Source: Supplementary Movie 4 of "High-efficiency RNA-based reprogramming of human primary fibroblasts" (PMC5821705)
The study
The authors transfect human skin fibroblasts with modified mRNAs encoding reprogramming factors plus miRNA-367/302 mimics to make induced pluripotent stem cell (iPSC) lines, then test what these lines can become.

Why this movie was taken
It is part of the test of mesoderm differentiation in culture. Line I50-2, made from fibroblasts of a healthy 50-year-old adult (F50), was grown in suspension as cell aggregates (embryoid bodies) and treated with a sequence of growth factors meant to direct cells to the cardiomyocyte lineage. Cultures were examined at about day 14; the exact day of this recording is not given. Single panel, bright-field transmitted light on a spinning disk microscope; no fluorescent marker, so grey levels show only how the material transmits light. The printed clock runs from 0 to about 11 s; many file frames are repeats (about 46 distinct). Scale bar 100 µm.

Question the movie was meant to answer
What, if any, functional behaviour characteristic of the intended cell type can be seen in the aggregates over these seconds, and where?

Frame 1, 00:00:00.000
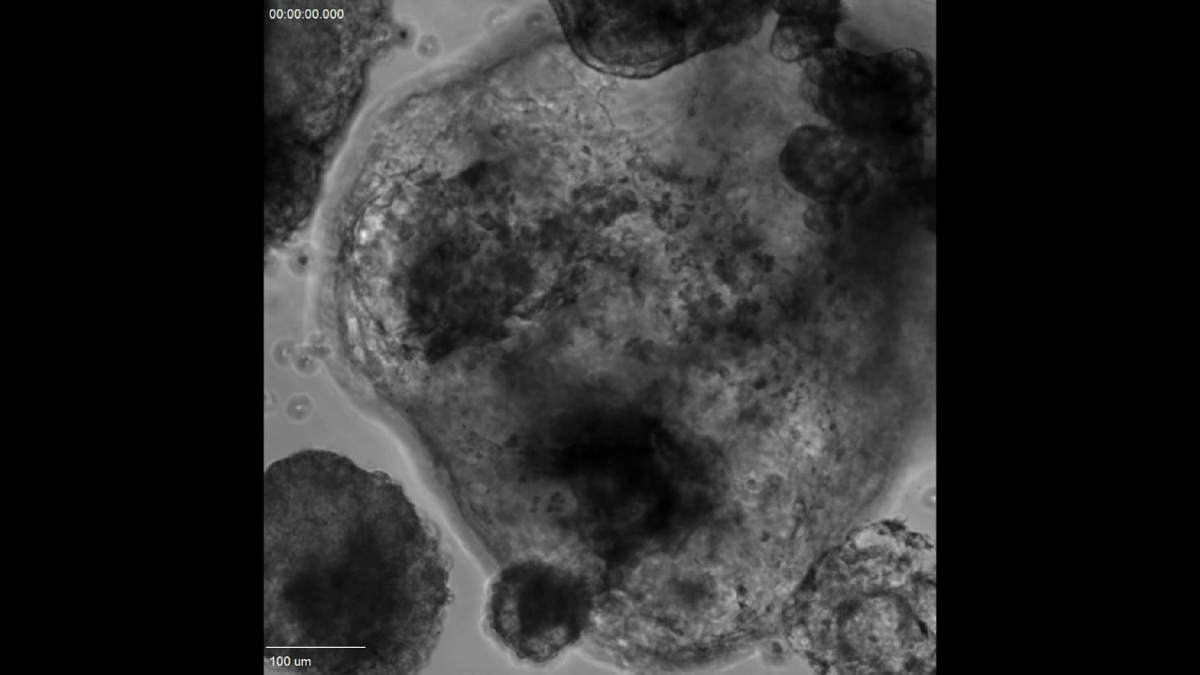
These embryoid bodies are mixed tissues grown from reprogrammed skin cells of a 50-year-old, which growth factors have steered through mesoderm toward heart muscle. If the steering worked, some cells should now be immature cardiomyocytes. In other human iPSC cultures, such cells depolarise without nerves. Calcium enters through L-type channels and triggers more release from the sarcoplasmic reticulum, sarcomeres shorten, and calcium is pumped back so the cell relaxes. Gap junctions spread each action potential, so a connected patch contracts as one and tugs its passive neighbours. Beats commonly come every one to two seconds, so eleven seconds should be enough to catch several.

The largest aggregate, roughly 600 µm across, is no longer a uniform ball: its cells have formed a smooth, translucent outer layer, looser granular tissue inside, and dense masses that block light because they are thick or tightly packed. This layout suggests regional differentiation, perhaps with cystic spaces. Smaller, mostly compact aggregates lie against it or nearby and could be moved passively.

No cell type can be assigned from transmitted light, and one still frame cannot show whether the tissue is relaxed or contracted. It serves as the reference: repeated, local, reversible shortening would indicate cardiomyocytes, whereas uniform displacement would suggest drift.

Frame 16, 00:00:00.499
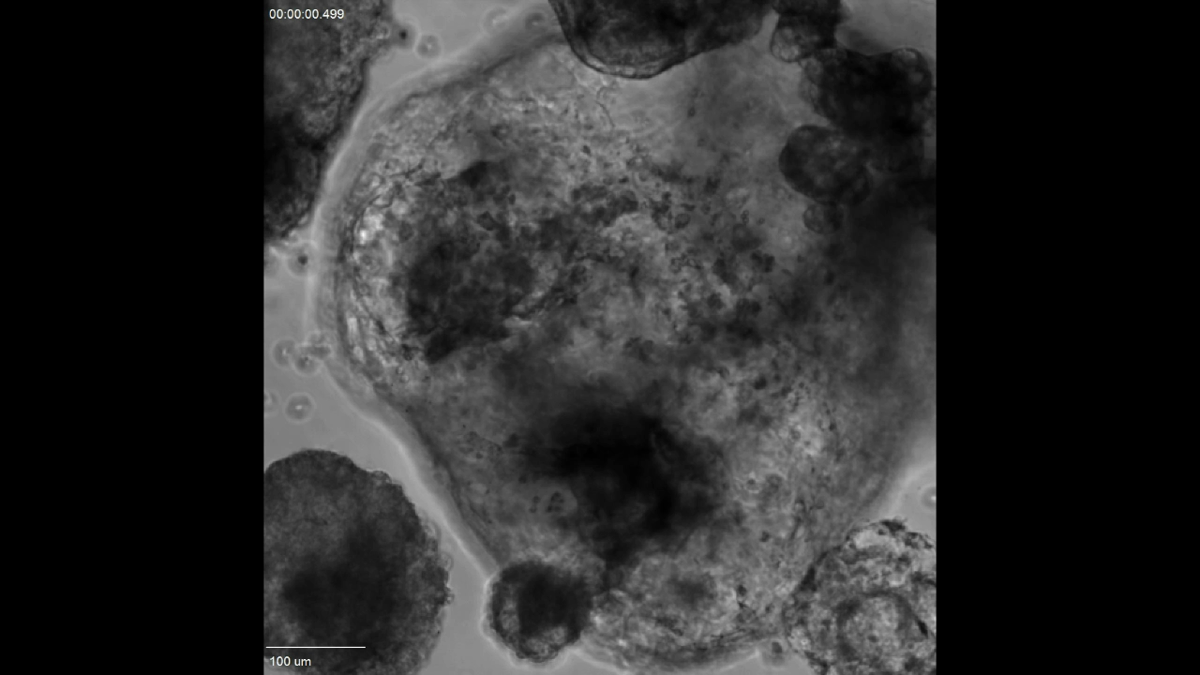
The large aggregate is mechanically quiet over this half second, but one neighbour is not. The outer layer, the granular tissue and the dense masses hold the same shape and spacing. The aggregate pressed against the outer layer beside the first dense mass, however, slides back along their shared border by about 2.5 µm between 0.25 and 0.5 s. Its border cells travel further than its interior, so it is changing shape rather than drifting as a block.

That quick return could be a contracted aggregate letting go, which would mean its pull began before the recording. It could also be recoil from a push outside the field, since most of this aggregate is out of view. One return cannot separate these.

In the large aggregate, if cardiomyocytes are present, the simplest reading is that they are between beats, with calcium low, sarcomeres relaxed and the membrane drifting toward threshold. Stillness this short fits equally well with tissue that contains no contractile cells. Because the large aggregate itself does not drift, any later local movement is easier to attribute to its own cells.

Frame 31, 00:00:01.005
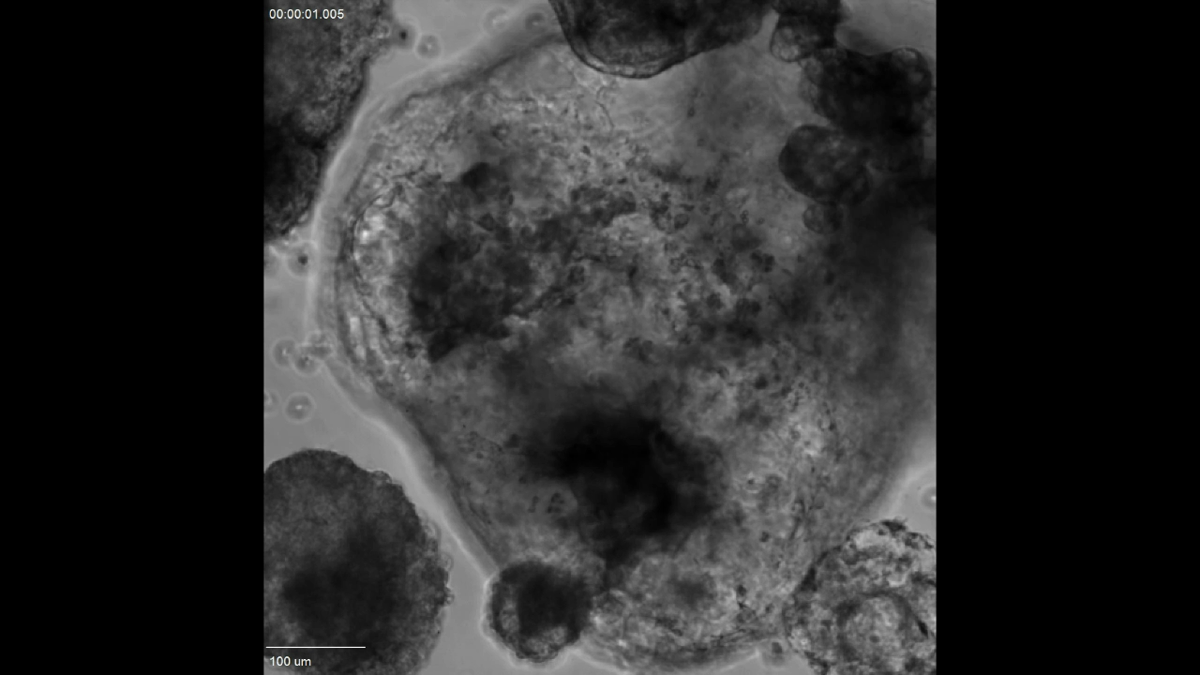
Two places inside the large aggregate now begin to shorten together, which fits the start of a contraction by cardiomyocyte-like cells. Both hold still until about 0.76 s. By 1.0 s the dense mass nearest the outer layer is drawn in from all sides: its upper rim and lower tip move nearly 3 µm toward its centre, its outer-facing edge about 1.5 µm, its ragged upper corner rounds up, and the looser tissue beside it is pulled along and looks smoother. The second dense mass starts to close on its own centre too, its upper edge moving about 2 µm away from the first mass, so it is not simply being tugged toward it.

Such fast, centripetal movement suggests active shortening: probably an action potential has raised cytosolic calcium, and actomyosin in coupled cells is pulling on passive tissue around them. The outer layer moves only about half a micrometre, so drift cannot explain it.

The neighbour at the outer layer, meanwhile, finishes sliding back. Recoil of the large aggregate is not yet visible; relaxation and repetition would separate a heartbeat-like cycle from a single twitch.

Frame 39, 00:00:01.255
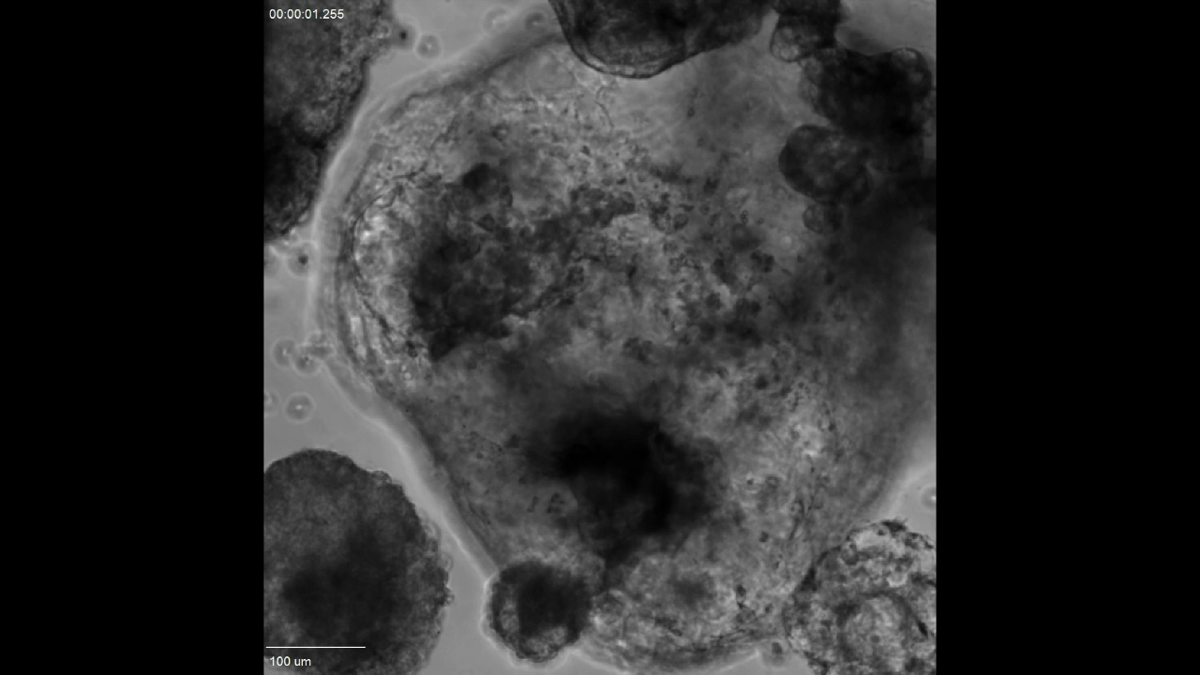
Both contractile sites complete their shortening now rather than relaxing. The first dense mass's upper rim and lower tip are drawn about 4 µm from rest and its outer-facing edge about 2 µm, all toward its centre, while tissue on its deeper flank moves about 2.5 µm the opposite way to meet them. The second dense mass has closed further too, its upper edge by more than 3 µm, and the tissue between the two sites hardly moves, so it must be stretched from both sides. The granular tissue toward the outer layer is crisp again but still displaced; its smoothing at 1.0 s was probably motion during the pull.

Movement converging on a centre shows that each site shortens by itself. If these are cardiomyocytes, calcium is probably near its height and cross-bridges are holding force against the elastic tissue around them. Both sites peak within the same quarter second, so they probably share one trigger. The outer layer follows by well under a micrometre. One pull does not establish a rhythm; the tissue must let go and the same sites must fire again.

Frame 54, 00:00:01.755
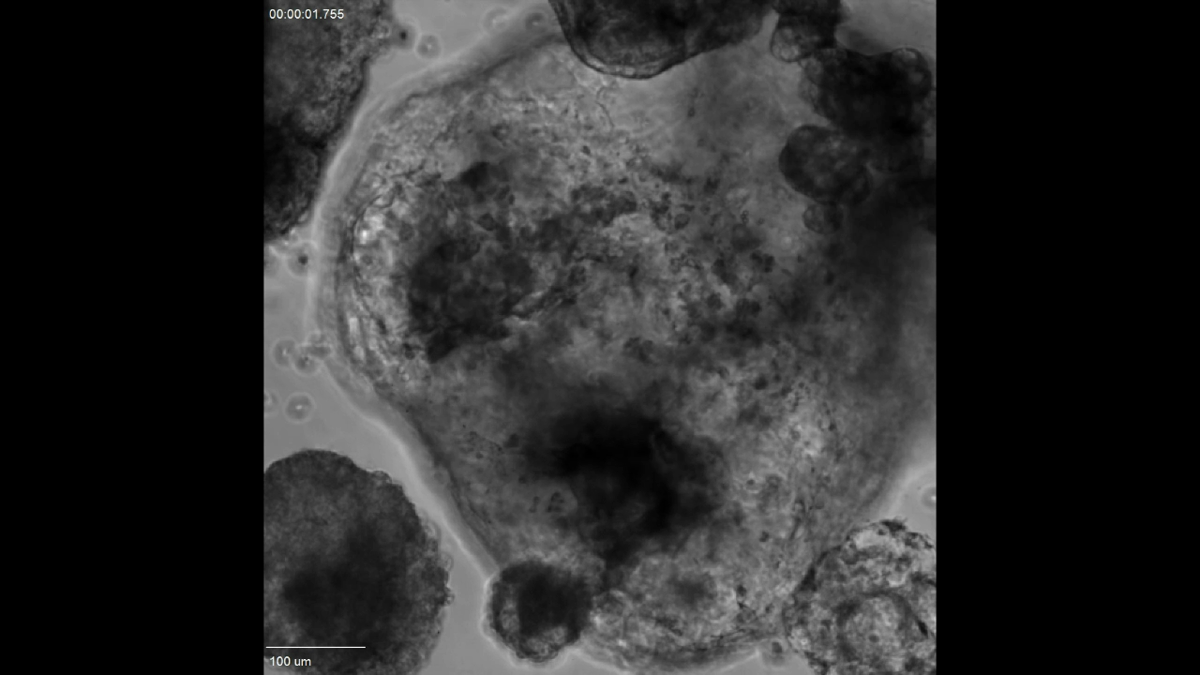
Both contractile sites relax, with most of the return in one quick step. At 1.5 s they have given back less than a tenth of their shortening. By 1.76 s about two thirds is gone: the first dense mass's upper rim and lower tip swing back about 2.5 µm and its outer-facing edge about 1 µm, its rounded upper lump flattens back into a ragged corner, and the cleft along its inner lower side opens. The second dense mass recoils in the same step, and the outer layer follows by a fraction of a micrometre.

The shortened state has lasted roughly three quarters of a second. In other immature iPSC-derived cardiomyocytes, long action potentials and slow calcium removal can prolong force; once calcium falls, cross-bridges release and stretched passive tissue recoils. Because each part returns along the path it took inward, this looks like release rather than a second, differently directed pull. A repeat of the inward step would support a rhythm.

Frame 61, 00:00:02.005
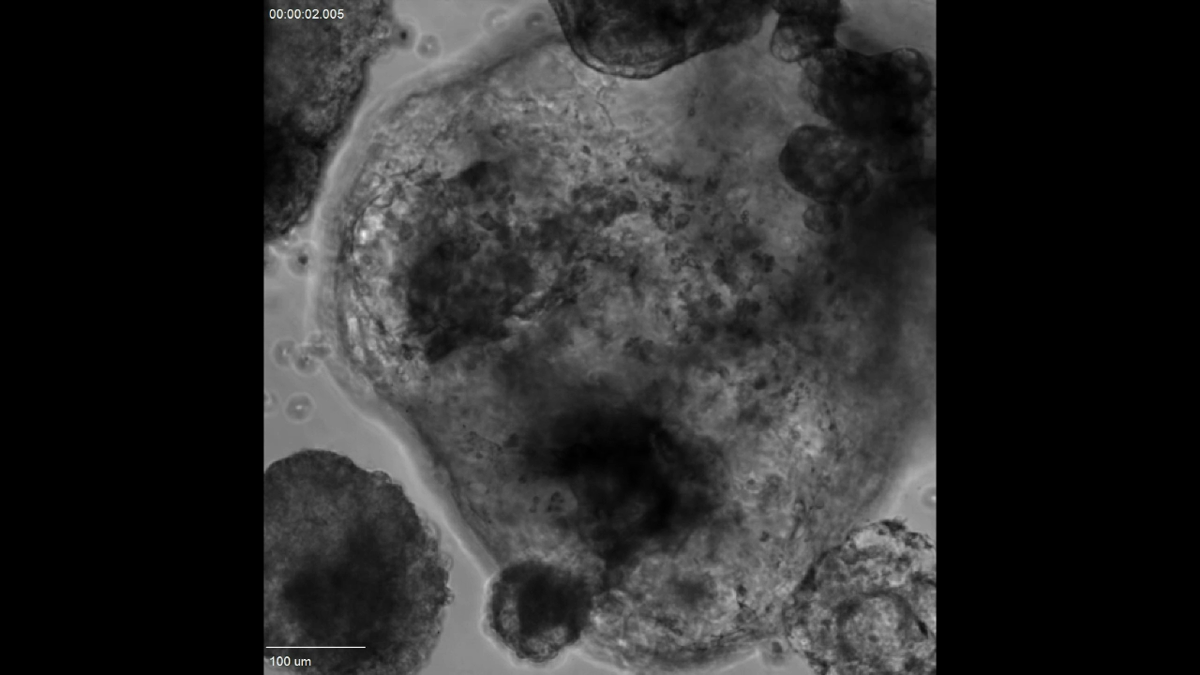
Both contractile sites finish relaxing, with no new contraction. The third of the shortening that remained is now released: the first dense mass's upper rim and lower tip return by a little over a micrometre and its outer-facing edge by about half of one. Its upper corner stays ragged and the cleft along its inner lower side stays open. The second dense mass also gives up its last micrometre or so, again in step with the first.

This is probably the later part of the same quick recoil, caught midway in the previous frame: most cross-bridges have let go, and the viscoelastic tissue around them has carried the cells back to their resting length. Only about 5% of the movement is left, close to the limit of what these frames resolve. If the cells are pacemaking cardiomyocytes, their membranes would now be drifting back toward threshold. Another inward pull in these same places is still needed to show a rhythm.

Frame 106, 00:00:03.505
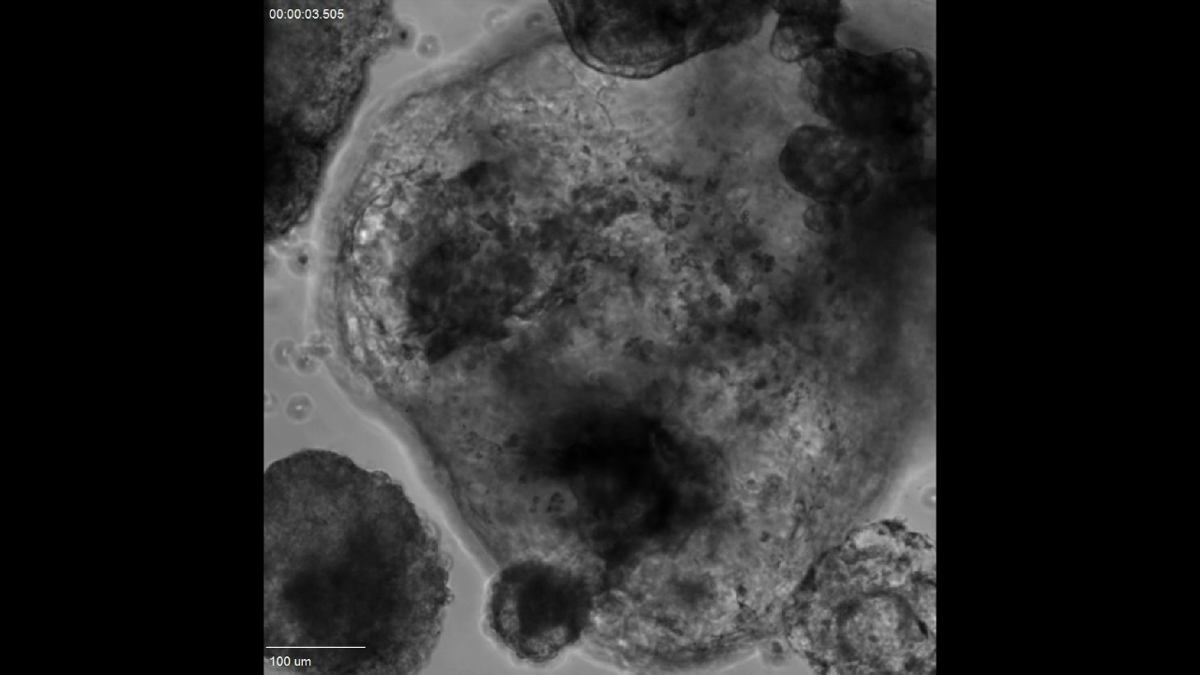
The contractile patch is at rest, and stays there for the whole 1.5 s. The dense mass keeps its ragged upper corner, the cleft along its inner lower side stays open, and the granular tissue toward the outer layer remains crisp. The creep seen just before has stopped, so relaxation was probably complete by about 2.0 s. No other region or neighbouring aggregate visibly starts to pull.

If these are pacemaking cardiomyocytes, this is a diastole-like pause: cytosolic calcium low, cross-bridges detached, the membrane slowly depolarising toward threshold. A second contraction as long as the first should have shown here. Counting from the first pull near 1.0 s, any cycle therefore lasts at least about 2.5 s, slower than the one to two seconds I suggested at the start. Few or weakly firing pacemaker cells, or recording below body temperature, could slow the rate, but neither can be judged here. A single isolated twitch also remains possible.

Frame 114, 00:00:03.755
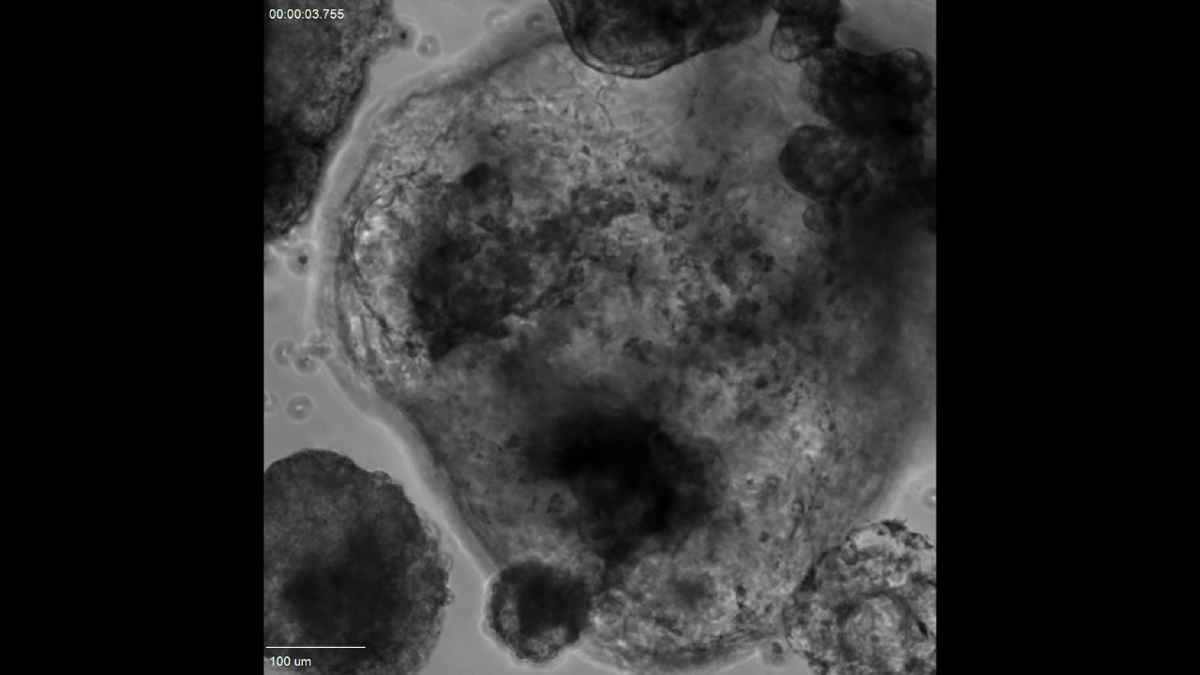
Both sites have contracted a second time, which makes a repeating, heartbeat-like cycle much more likely than a single twitch. Within a quarter second the first dense mass's upper rim and lower tip pull nearly 4 µm toward its centre and its outer-facing edge about 2 µm; its ragged upper corner rounds up, the cleft along its inner lower side narrows, and the looser tissue toward the outer layer is drawn in. The second dense mass closes on its own centre in the same interval, by up to 3 µm. The neighbouring aggregates shift by half a micrometre or less.

Onsets near 1.0 and 3.75 s give a first interval of about 2.5 to 3 s, or 20 to 24 per minute. Returning to the same shape at the same two sites suggests the same coupled cells fired again: probably a spontaneous action potential, calcium entry and release, then sarcomere shortening. Smooth muscle usually contracts more slowly, so cardiomyocytes fit better, though the cell type remains inferred. Two events give only one interval, so regularity is untested.

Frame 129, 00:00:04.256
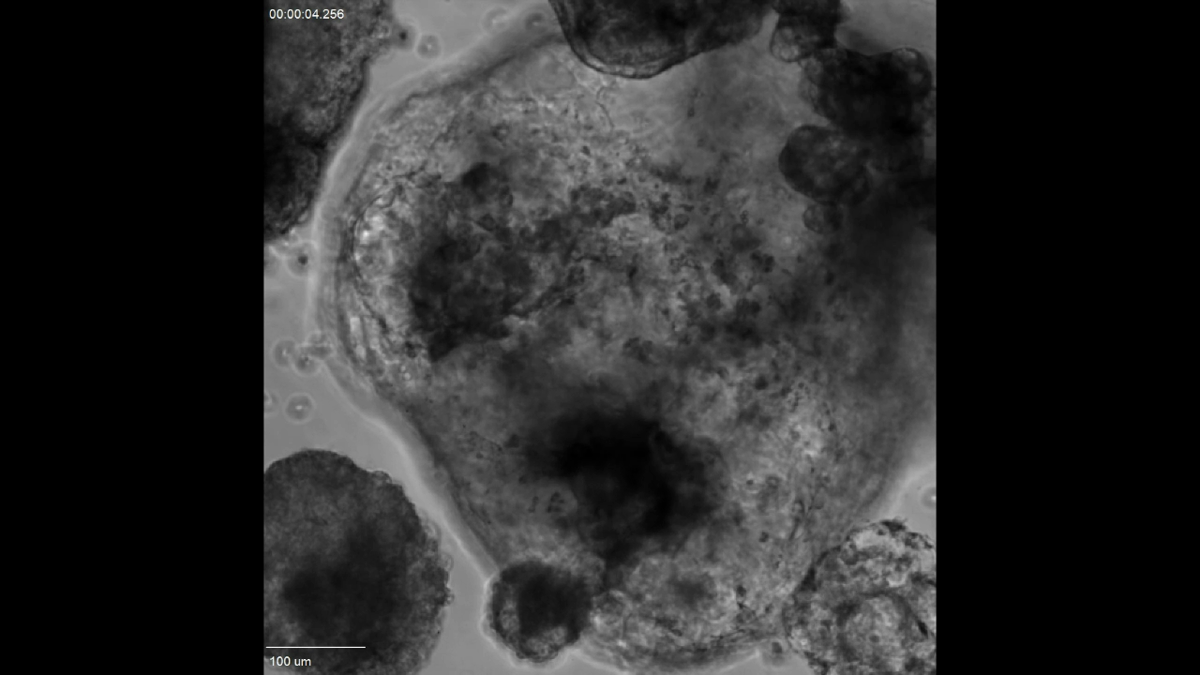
Both contractile sites hold their second contraction and are beginning to let go. Shortening peaks at 4.0 s, with the first dense mass's upper rim and lower tip about 4 µm inward. By 4.26 s about a fifth of it has been released, roughly a micrometre at the rim and tip and less at the outer-facing edge. The second dense mass has given back somewhat more, nearly a third. The rounded upper lump and narrowed inner-lower cleft persist, and the tissue toward the outer layer is crisp but still displaced, supporting the view that the smoothing at the first onset was largely motion.

About half a second after onset the first contraction was also still held, so the two events share a fast pull followed by a slow phase. In immature iPSC-derived cardiomyocytes, a prolonged action potential and slow calcium removal could sustain cross-bridge force like this; here that remains inference. The early give may be the first cross-bridges detaching as calcium begins to fall. If this beat follows the first, a quick recoil should come soon.

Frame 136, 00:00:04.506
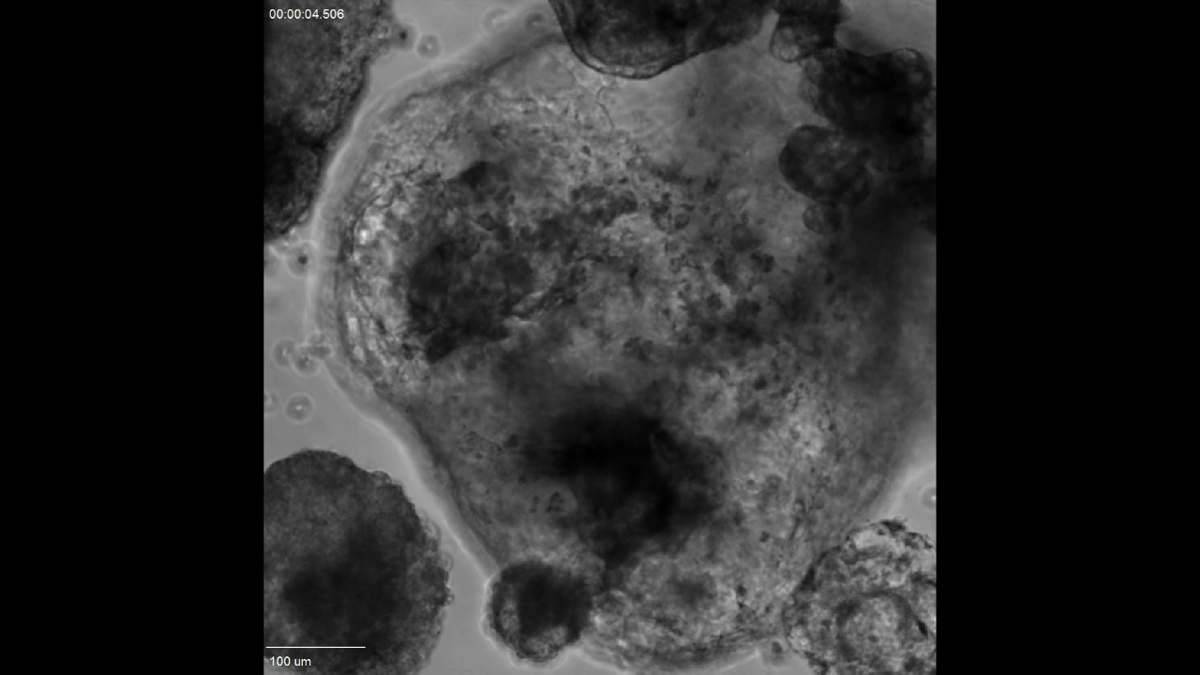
Both sites have relaxed from their second contraction in one quick step, as they did after the first. Within a quarter second the first dense mass's upper rim and lower tip swing back about 2.5 to 3 µm and its outer-facing edge over a micrometre, its rounded upper lump flattens into the ragged corner, and the cleft along its inner lower side reopens. The second dense mass recoils with it by about 2 µm at its upper edge. Only a tenth to a fifth of the movement is left.

Both contractions lasted roughly three quarters of a second from pull to recoil, and both return the masses toward the same resting shape, which favours one machine repeating one cycle. In cardiomyocytes, repolarisation and calcium removal would let cross-bridges detach while stretched passive tissue pulls the masses back, though calcium and voltage are not measured here. Two masses letting go together again suggests a shared trigger. If the rhythm is regular, another contraction should begin near 6.5 s.

